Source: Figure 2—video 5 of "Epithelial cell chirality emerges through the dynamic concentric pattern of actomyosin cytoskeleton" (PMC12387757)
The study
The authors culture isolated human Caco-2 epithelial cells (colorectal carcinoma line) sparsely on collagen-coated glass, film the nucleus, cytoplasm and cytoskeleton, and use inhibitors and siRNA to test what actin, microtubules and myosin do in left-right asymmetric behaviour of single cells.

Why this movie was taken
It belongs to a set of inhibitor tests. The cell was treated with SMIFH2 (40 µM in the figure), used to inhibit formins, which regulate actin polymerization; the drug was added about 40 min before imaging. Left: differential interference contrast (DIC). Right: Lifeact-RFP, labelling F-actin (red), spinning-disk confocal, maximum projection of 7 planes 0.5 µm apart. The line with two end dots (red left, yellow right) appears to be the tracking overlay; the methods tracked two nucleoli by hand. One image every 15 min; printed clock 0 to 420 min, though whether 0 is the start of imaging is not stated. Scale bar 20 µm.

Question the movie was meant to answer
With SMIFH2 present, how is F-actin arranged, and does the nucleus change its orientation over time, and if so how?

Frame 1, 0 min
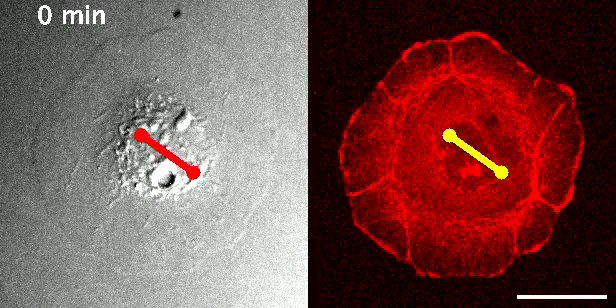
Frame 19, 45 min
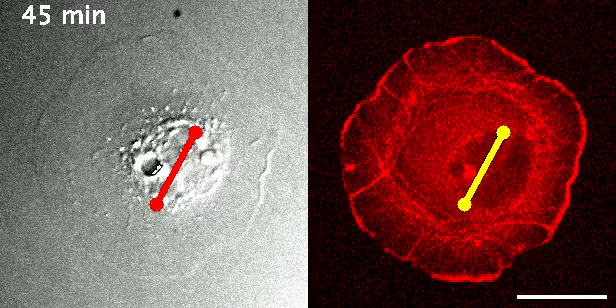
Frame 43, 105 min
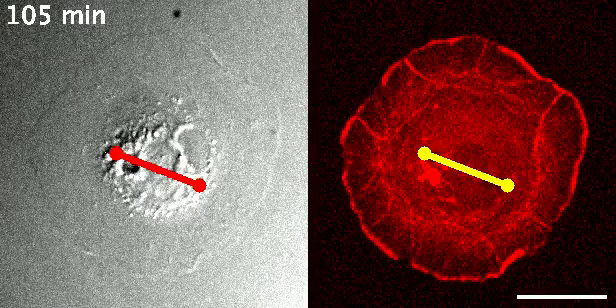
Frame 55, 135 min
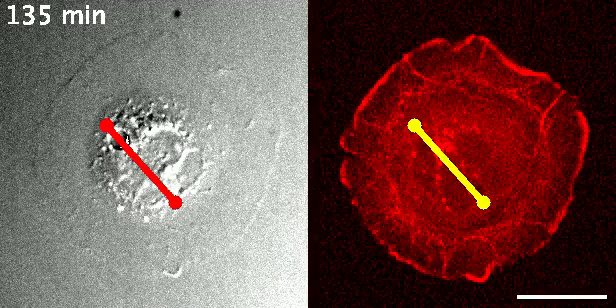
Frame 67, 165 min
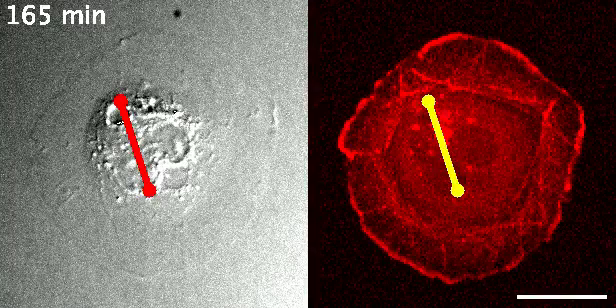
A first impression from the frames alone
The nuclear mass seems to orbit clockwise, as well as spin, for about the first 3 h, then turns nearly in place. Seen: judged by eye from the granular margin in DIC and the Lifeact-dark areas, the centre of the nuclear region is displaced toward one flank at 45 min, toward the next at 90-105 min and the opposite one at 135 min, then to the fourth side by 165-195 min. The excursion is several microns, in the same clockwise sense as the spin. Afterwards the centre wanders much less, and the tracked line's midpoint moves under 1 µm in the late intervals. Inference: the torque may act off-centre, or the nuclei may be carried by a circulating cytoplasmic flow and only later centred. The orbit could also explain why the large vacuole appeared to stall while the line swept past it. Swirling and nuclear rotation are known from other spread cells, but a switch from orbiting to spinning in place is not raised in the background.

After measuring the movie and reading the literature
Off-centre nuclear region circles as it spins
In a drug-treated human epithelial cell the nuclear region circles the cell middle clockwise while it spins, with a second smaller circuit instead of a stop at three hours, and single nuclei in three other rotating cells, one of them untreated, also circle clockwise.

Two tests that would settle this could not be completed: nuclei could not be segmented in this movie, and the instantaneous centre of rotation could not be located. What I followed is the granular nuclear region, which mixes nuclei, vacuoles and granules.

With the tracking line masked, the centre of that region moved right, down, left and up within a nearly still cell outline: one clockwise circuit of about 2.5 um radius by 195 min. Its swept area exceeds nearly all shuffled versions of the same steps (p 0.0002-0.002), though net angle alone does not (p 0.10-0.15).

The switch at 3 h is not there. A second clockwise loop runs from 195 to 285 min (p below 0.01); only then does the orbit vanish. The line's midpoint seemed to settle because its marks were re-placed: it jumped 5.8 um between two images and the line shortened. During the second loop the mass turned much further than the line, so orbit and spin are not locked together, and granule movement may contribute.

Other movies show nuclei more clearly. Of five opened, three rotating cells had a measurable nucleus, and all three orbited clockwise: a second SMIFH2 cell with the nucleus outlined by the authors (162 deg), a DIAPH2-knockdown cell (212 deg) and an untreated cell. A latrunculin cell did not; a CK666 cell could not be measured. That is one cell per condition. The radius about the cell centre fell in two of the three, but not in the untreated cell, so centring is not a general result.

The simplest cause, inferred and untested, is that an off-centre nucleus is carried by the clockwise cytoplasmic circulation that the paper reports. Off-centre torque remains possible.

The paper (the only one opened) plots angle and flow speed, not nuclear position, in the figures I viewed. Its Methods say that the nucleus 'always rotates around the center of the nucleus'. Three nuclei here do not keep to that, which might matter for angular speeds calculated about a chosen centre. Searches found no report of nuclear orbiting but missed the classic nuclear-rotation papers, so that absence is weak evidence. This is a modest, largely expected extension of a known swirl, plus a correction to one stated assumption.

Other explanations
1. Redistribution of granules and vacuoles as the whole cause in the main movie (about 20%). For: the mass is mixed, vacuoles change, two nuclei become clear only from about 165 min, and orbit and line spin decouple in the second loop. Against: outlined nuclei orbit in three other cells.
2. Re-placed marks. Explains the apparent switch in the midpoint; not the orbit, measured with the line masked.
3. Off-centre torque on the nucleus (about 10%). Untested.
4. Random wander. Unlikely for 0-195 and 195-285 min by swept area; not rejected by net angle, nor after 285 min.
5. Stage drift or moving outline. Against: outline stable to about 3 px until 180 min, orbit also in the fixed frame. In the untreated cell the outline changes strongly, though the fixed-frame test holds.
6. SMIFH2-specific effect. Not needed: seen in one untreated and one DIAPH2 cell.

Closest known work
PMC12387757 (source; the only paper opened): same clockwise spin and circulation, from which carriage of an off-centre body would be expected; it measures only angle and says the nucleus always rotates about its own centre. Left as new: the path of the nucleus round the cell centre. PMC10942803 (search result only, not opened): left-right organelle positioning in C2C12 cells. PMC6432717 (search result only, not opened): actin swirling in confined fibroblasts, circular actin in epithelial cells. The melanophore nuclear-rotation paper cited by the source, and nuclear-rotation work I recall, were not returned by the searches, so whether they describe an orbit is untested.

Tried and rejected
Full rigid-body search on DIC returned nothing. Masked registration ran, but poles were scattered and rotations at 60-105 min (3, -6, 6 deg) disagreed with the line (26, 24, 15), so no centre of rotation is claimed. DIC texture in the untreated cell showed no orbit (p 0.70), as granules spread widely there (inference); the nuclear hole was used. That hole had one bad frame dropped and a few irregular ones. CK666 outlines ragged (p 0.19). Fig6-video2 outline fills are noisy (11,000-17,000 px), path under half a turn. Latrunculin nuclear offset drifted 41 deg clockwise relative to the cell because the outline moved; in the fixed frame it was anticlockwise. Dropped from my first version: orbit rate comparable to spin, and shrinking by centring.

